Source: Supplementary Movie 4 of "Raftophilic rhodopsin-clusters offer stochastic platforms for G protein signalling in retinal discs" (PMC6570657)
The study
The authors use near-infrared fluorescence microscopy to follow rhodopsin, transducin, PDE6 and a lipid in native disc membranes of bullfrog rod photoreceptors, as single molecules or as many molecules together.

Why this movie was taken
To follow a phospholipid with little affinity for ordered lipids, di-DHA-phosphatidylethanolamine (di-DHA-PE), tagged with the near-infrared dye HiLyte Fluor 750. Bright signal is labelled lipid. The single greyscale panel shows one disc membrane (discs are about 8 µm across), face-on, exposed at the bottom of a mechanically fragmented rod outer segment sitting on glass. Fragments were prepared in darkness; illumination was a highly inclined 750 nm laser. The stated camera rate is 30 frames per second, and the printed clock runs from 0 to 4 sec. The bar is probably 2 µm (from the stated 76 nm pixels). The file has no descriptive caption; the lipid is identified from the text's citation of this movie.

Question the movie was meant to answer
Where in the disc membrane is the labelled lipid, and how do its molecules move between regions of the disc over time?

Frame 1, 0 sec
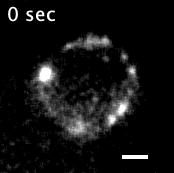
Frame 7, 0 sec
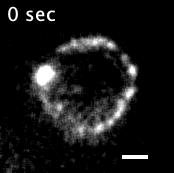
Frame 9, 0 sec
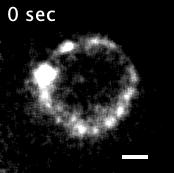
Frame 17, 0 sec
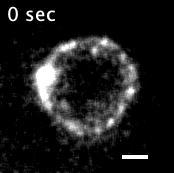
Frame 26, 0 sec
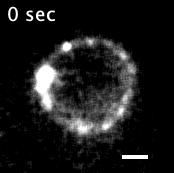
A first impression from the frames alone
Rim lipid keeps returning to the same few addresses, roughly evenly spaced around the edge. Seen: individual rim spots come and go, but compact spots reappear at nearly the same positions on the flank opposite the deposit. One address toward the far end of that flank is lit in frames 1, 7, 13, 26, 30, 47, 51, 92, 102, 123 and 146. The next is lit in frames 1, 7, 13, 26, 88, 92, 110, 123 and 127. Others, including the second capture site, recur in frames 88, 98 and 146. Read by eye from the contact sheets, neighbouring addresses lie about 18-20 degrees apart, close to 1-1.2 µm along the rim, and each recurs within about 0.2 µm. The notes judged fixed incisure mouths less likely because four spots partly merged, but a repeated address matters more than the lifetime of one spot. Known: amphibian discs can have more than 20 incisures, which on a rim about 22 µm around would be spaced about 1.1 µm. Inference: transient lipid may repeatedly visit incisure mouths or periodic rim-protein or spacer sites, so a mobile lipid would map a fixed rim scaffold. Eye selection and image filtering could exaggerate the regularity.

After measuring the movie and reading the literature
Rim lipid favours a few lasting spots
Around the edge of one frog photoreceptor disc, a tagged lipid is repeatedly brighter at some of the same places over about five seconds, but even spacing was not established and nothing in the movie shows what those places are.

The proposed cause, a fixed rim scaffold, cannot be tested here: no rim or incisure marker was imaged. The even spacing was tested and not established. What remains is that lipid brightness recurs at particular places along the edge, in this disc and in the one other lipid disc available.

In this disc, spots more than a second apart land within 0.2 µm of each other 1.7 times as often as when blocks of the movie are rotated at random (0 of 300 null runs). The named flank alone gives 1.97, although its half-movie profile correlation is not significant (p=0.13). The reader's two addresses match 323° and 340°, in 9 of 11 and 9 of 9 named frames. Strong sites matter most, but a weak excess survives removing five of them (1.27, p=0.015).

"Keeps returning" fits some sites and not others. The places at 340° and 33° never empty; they are lasting bright patches that flicker. Those at 323° and 301° empty and refill, 3 of 3 times each. Across twelve sites, 19 of 27 emptyings had a spot before and after, against 43% for positions in general, a comparison biased by how the sites were chosen.

Gaps between sites run from 0.84 to 1.90 µm. Between 3 and 8% of simulated random sites, seen through the same detector, look as regular, and the detector largely sets the mean gap. One marginal bump at 1.14 µm in the pair correlation has no second-order partner. Addresses found separately in each half agree only moderately, 6-9 of 12.

Movie 3 repeats the recurrence (1.35) but not the regularity. Two results weaken a biological reading: the rhodopsin disc edge passes the same recurrence test at very low contrast (1.65), and bright sites tend to sit where the rim bulges outward, right at the edge of significance. Static outline shape, deeper discs or illumination may therefore contribute.

The paper reports a vigorously fluctuating ring and rapid return of strays. Its ten-second average is uneven but smooth, without obvious discrete spots. PDE6 forms immobile rim hot spots, the nearest known pattern. Frog rods have up to about 20 incisures; the mouse rim scaffold is continuous.

My inference: irregular, seconds-long bright patches on a fast lipid ring, biological or geometric. Scaffold mapping remains possible at about one in eight. Imaging lipid and a rim or incisure marker in the same disc would decide.

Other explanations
(1) Static geometry or optics (tilted or overlapping edge of deeper discs, uneven inclined light), about 27% as main cause. For: the rhodopsin disc edge, with only about 6% contrast, gives nearly the same statistic, 1.65; rim outward offset correlates with bright sites at r=0.37, exactly at the null limit (0.37). Against: rim width does not (r=0.02); radial-maximum tracing gives the same recurrence; some sites empty and refill.
(2) Fixed scaffold (incisure mouths or rim-protein sites) visited by mobile lipid, about 12%. For: true refilling at 323° and 301°; mean gap near that expected for about 20 incisures (inference); fairly low gap CV. Against: 3-8% of random simulations are as regular; no second-order peak; Movie 3 not regular; mean gap largely set by the detector; no landmark.
(3) Camera columns or codec, about 2%. Interior column residual correlates -0.41 with upper rim and 0.05 with lower; but upper and lower residuals correlate at 0.43, and a small 8-px codec step exists, so a minor share is not excluded.
(4) A few dye clusters or stuck molecules at the rim: not excluded, and could be what the never-emptied patches are (a form of the best explanation).

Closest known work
Nearest: PMC6570657 (source, opened): same fluctuating lipid rim, and immobile PDE6 hot spots at the rim. Left as new: only that lipid brightness along the rim recurs at particular angles, in 2 of 2 lipid discs. PMC10361718 (opened, passages): frog rods have up to 20 incisures, amphibian rods may have over 20; no lipid dynamics. PMC8758146 (opened, passages): mouse rim scaffold of PRPH2-ROM1 is continuous, which does not by itself predict micrometre-spaced sites. PMC3360601 (opened, searched for frog; only references returned). PMC9645710 and PMC10665016 (abstracts only): rim proteins. My searches found no paper on recurring phospholipid spots along a disc rim; the 1987 bullfrog incisure paper cited by the supplement was not available.

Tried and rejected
Rim-tracing error as sole cause (radial maximum agrees). Column/codec pattern as main cause. Drift: deposit moves about 0.3 px in x and 1.5 px in y (0.1 µm), small beside the 0.2 µm window. Spectral test on the mean profile: peaks at several periods (2.5, 1.4, 1.2, 1.1, 0.9 µm at nominal p<0.05), not one; discarded because rotating blocks also destroys static sites. That same null shows recurrence but cannot tell real sites from static outline structure. First Movie 3 run failed on scale-bar reading, redone. My earlier statement that about five sites carry the effect was too strong: a weak excess remains without them.

